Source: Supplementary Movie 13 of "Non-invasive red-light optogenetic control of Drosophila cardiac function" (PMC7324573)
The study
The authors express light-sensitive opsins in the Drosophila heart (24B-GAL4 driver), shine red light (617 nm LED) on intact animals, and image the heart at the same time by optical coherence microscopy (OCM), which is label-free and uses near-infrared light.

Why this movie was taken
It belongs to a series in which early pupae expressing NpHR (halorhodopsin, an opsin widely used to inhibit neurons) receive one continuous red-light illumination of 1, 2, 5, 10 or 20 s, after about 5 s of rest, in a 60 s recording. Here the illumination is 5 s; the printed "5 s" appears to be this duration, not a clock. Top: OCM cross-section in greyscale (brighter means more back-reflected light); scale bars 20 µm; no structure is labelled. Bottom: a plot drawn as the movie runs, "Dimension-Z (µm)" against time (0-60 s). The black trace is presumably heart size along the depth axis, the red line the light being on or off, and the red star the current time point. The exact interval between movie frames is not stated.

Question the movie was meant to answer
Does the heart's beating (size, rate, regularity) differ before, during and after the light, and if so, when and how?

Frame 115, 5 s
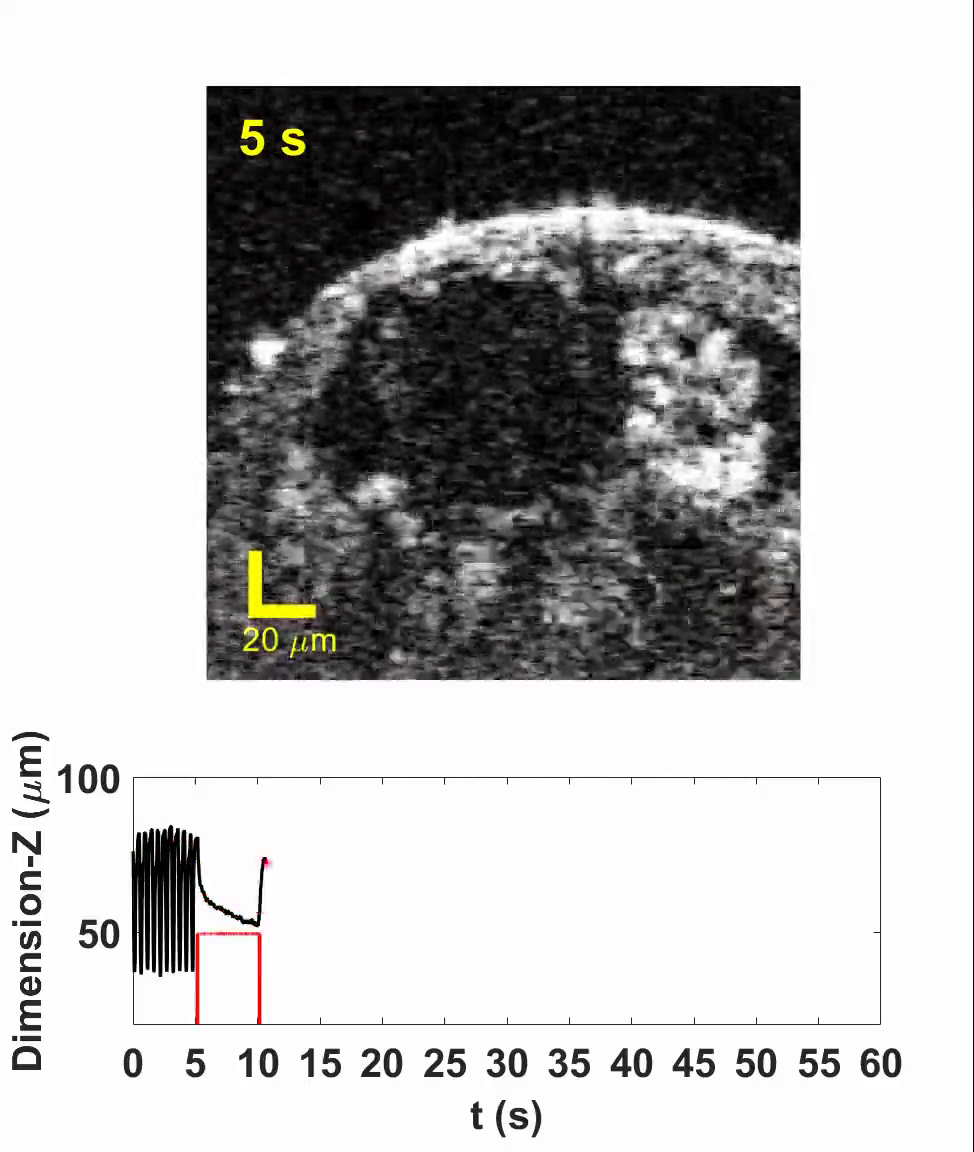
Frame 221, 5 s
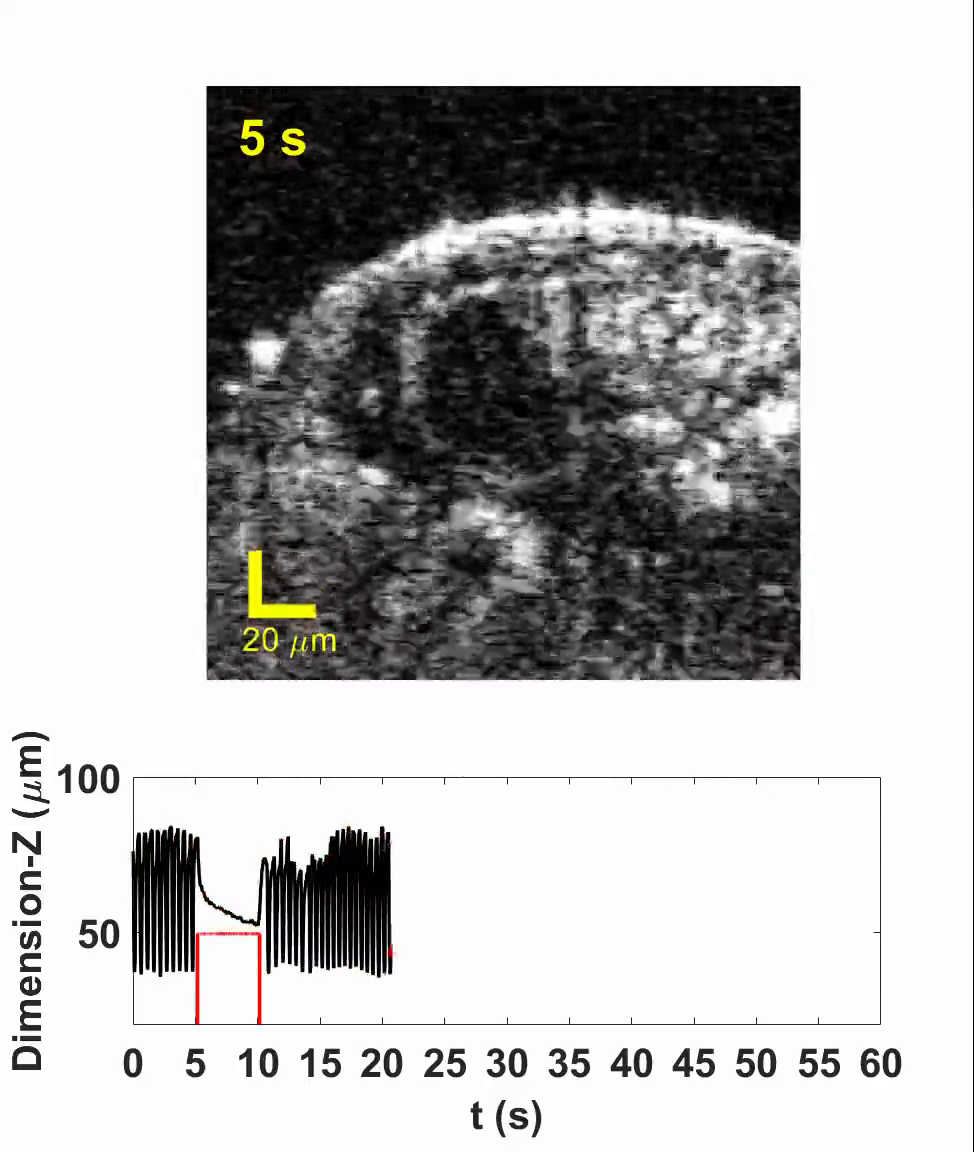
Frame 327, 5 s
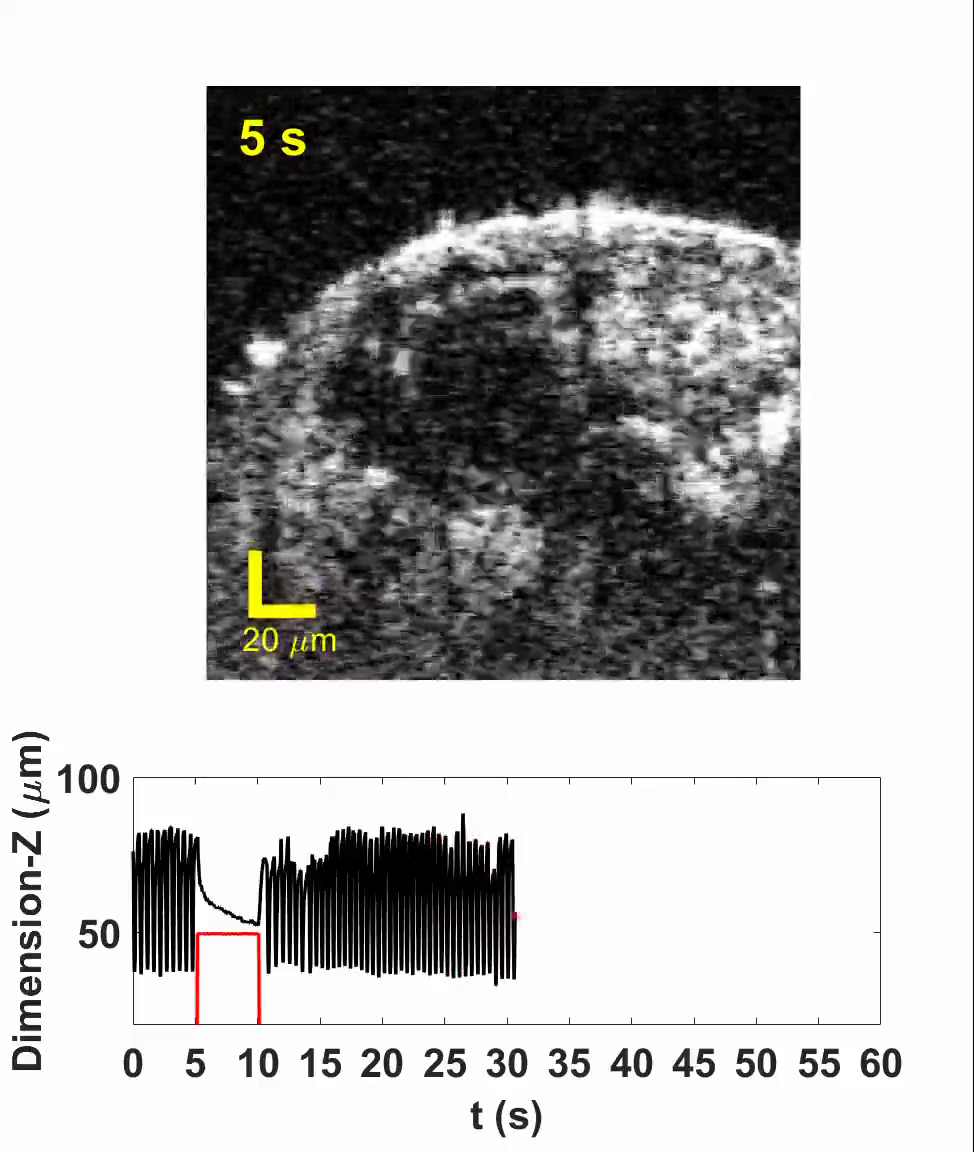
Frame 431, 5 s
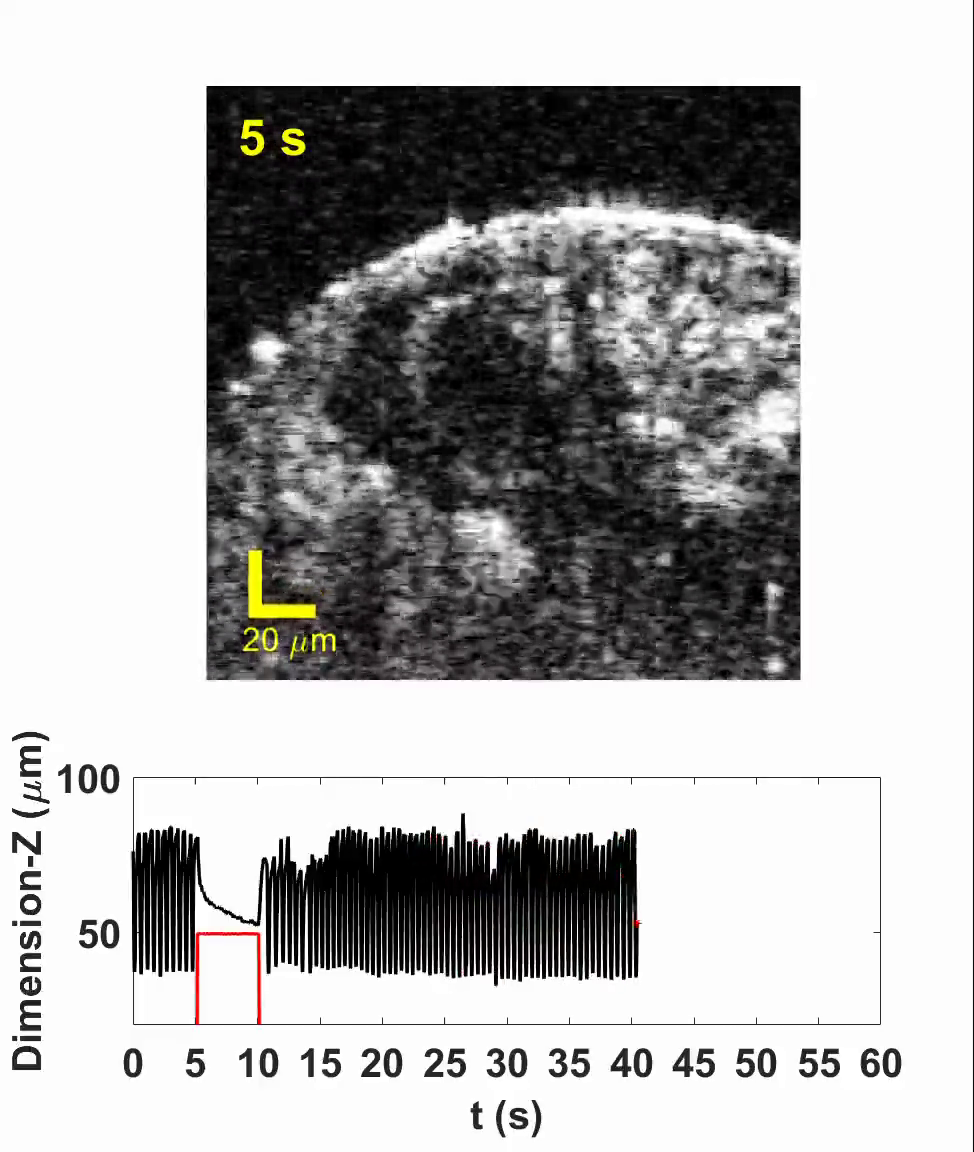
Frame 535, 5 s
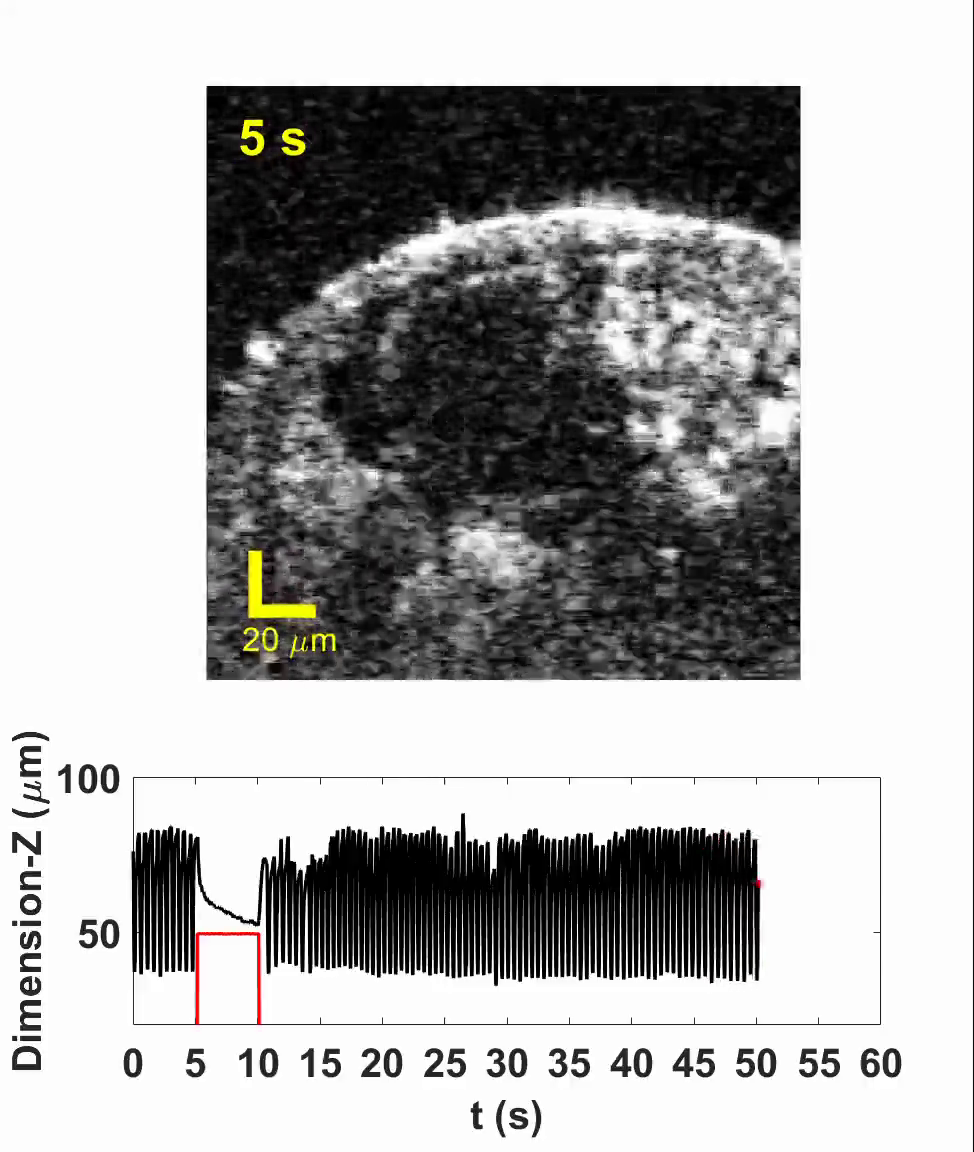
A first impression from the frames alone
Rate overshoots after release and decays over tens of seconds. Seen: the rate is about 1.9 per second before light, about 2.2 from about 15 to 25 s, then about 2.05, 2.0 and 1.9 by 45-50 s. A 5 s inhibition therefore leaves an after-effect lasting several times longer. From the companion recordings summarised earlier, the peak grows with light duration. Inference: this suits an accumulated load such as intracellular chloride, extracellular potassium or changed calcium stores, or compensation for missed circulation. If so, NpHR is not a neutral silencer in this heart.

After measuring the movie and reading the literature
Fly heart speeds up after light-induced stop
After light stops one fruit fly pupa's heart for five seconds, it restarts slowly, then beats about 15% faster than before and takes about 35 seconds to settle; the source paper already reports and plots this.

What cannot be settled comes first. The movies do not separate the opsin's ionic load from the arrest itself, and no opsin-free 60 s recovery series is available. The mechanism offered by the first reader is therefore untested.

The observation is sound. In Movie 13 the heart beats at 1.93 Hz, stops during five seconds of red light, restarts at or slightly below its earlier rate, then climbs to about 2.2 Hz at 15-20 s and is back at 1.92 Hz by 45-50 s. Tissue motion alone and the drawn trace agree. The first ten seconds of overshoot, 12-15% above rest, stand clear of the roughly 2% wander in the late part of the 1 s movie. The later 3-7% tail is only marginal window by window, and its time constant is 14 or 38 s depending on the assumed floor. A slow spell at 52-55 s shows that this heart also varies without light.

A rise of at least 10% appears in 4 of 5 other movies: after 2, 10 and 20 s of light in the same series, and in a separate early-pupa recording, from about 2.0-2.15 to 3.3 Hz after 10 s. After 1 s it does not. Size grows with duration (106, 112, 115, 133, 147%), although resting rate also falls across the series and inflates the trend, and the 2 s and 5 s peaks are equal in absolute rate.

The paper reports all of this: Fig. 5a plots this sweep, with the slow start, the 120% peak, the tail and the late dip; 18 pupae are summarised; the discussion describes exponential decay like recovery after exercise. Its own distribution narrows the reader's generalisation. After 5 s of light the median recovery time is about zero, so at least about half of the pupae showed no lasting rate above 120%. The paper's cutoff hides smaller tails, so these animals may still have had one, but I measured it in only one.

For cause, I favour a duration-dependent after-effect of hyperpolarisation, ionic or in pacemaker currents, at about 50%. Halorhodopsin produces a larger post-light potassium surge than archaerhodopsin in mouse cortex. Against it, the tissue differs, and in fly larvae chloride equilibrium is already positive to rest. A response to the arrest itself gets about 33%. Heating gets about 10%: the one printed wild-type early pupa shows no evident speeding after 10 s of light by eye, but its beats could not be counted reliably.

This is a real, published result. Nothing new remains in the observation; the mechanism, and the tail below the paper's cutoff in other animals, are open.

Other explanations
A. Response to the arrest itself, whatever the silencer (circulation, hormones, stretch, calcium after quiescence): about 33%. For: the paper likens it to recovery after exercise. Neutral: extra beats to 60 s are about 5 of 10 missed (5 s), 14 of 18 (10 s), 19 of 35 (20 s) by arithmetic on a check, no fixed repayment. Oxygen debt is unlikely because fly oxygen comes by tracheae (established knowledge). 
B. Heating or direct red-light response: about 10%. Against: 1 of 1 printed wild-type early pupa under 10 s light shows no evident speeding by eye (I could not count its beats reliably), and the text says controls were unaffected. Not excluded for 20 s light. 
C. Spontaneous drift as the whole cause: about 5%. For: resting rate falls 1.98 to 1.76 Hz across the series in order of duration (acquisition order unknown), and the slow spell at 52-55 s. This falling baseline inflates the normalised growth; absolute peaks still rise (2.09, 2.20, 2.20, 2.48, 2.58 Hz, ratio times rest), although 2 s and 5 s are equal. 
D. Tracing or plotting artefact: about 2%; image-only rates agree for Movie 13.

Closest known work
PMC7324573 (opened; source): the same phenomenon, movie and conclusion. Left as new: nothing in the observation; only that a tail below the paper's 120% cutoff is measurable in this animal. 
PMC6789470 (opened, passages): same driver and NpHR line, larvae; heart stops in light and restarts; no overshoot quantified in the passages read. 
PMC10400552 (opened, passages): potassium surge after halorhodopsin light, smaller with archaerhodopsin; mouse cortex, 90 s light, no heart. 
PMC6029800 (opened, passages): raised excitability during and after NpHR in fly larval motor circuits; not heart. 
PMC5024162 (abstract only): anion channels versus Arch in rat cardiomyocytes; no overshoot in the portion seen.

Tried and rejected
First trace calibration: wrong axis edge, discarded. Trough counts in the 1, 10 and 20 s movies: missed beats, image rates used instead. A single decay constant: rejected, 14 s versus 38 s depending on the floor. Beat repayment: inconsistent fractions. A general claim that 5 s of light leaves a long after-effect: narrowed, because the paper's median recovery time at 5 s is about 0 s of n=18. Counting beats in the printed wild-type M-mode: resolution too low, judged by eye. Seven searches returned no other report of this overshoot in fly hearts; open-access only.

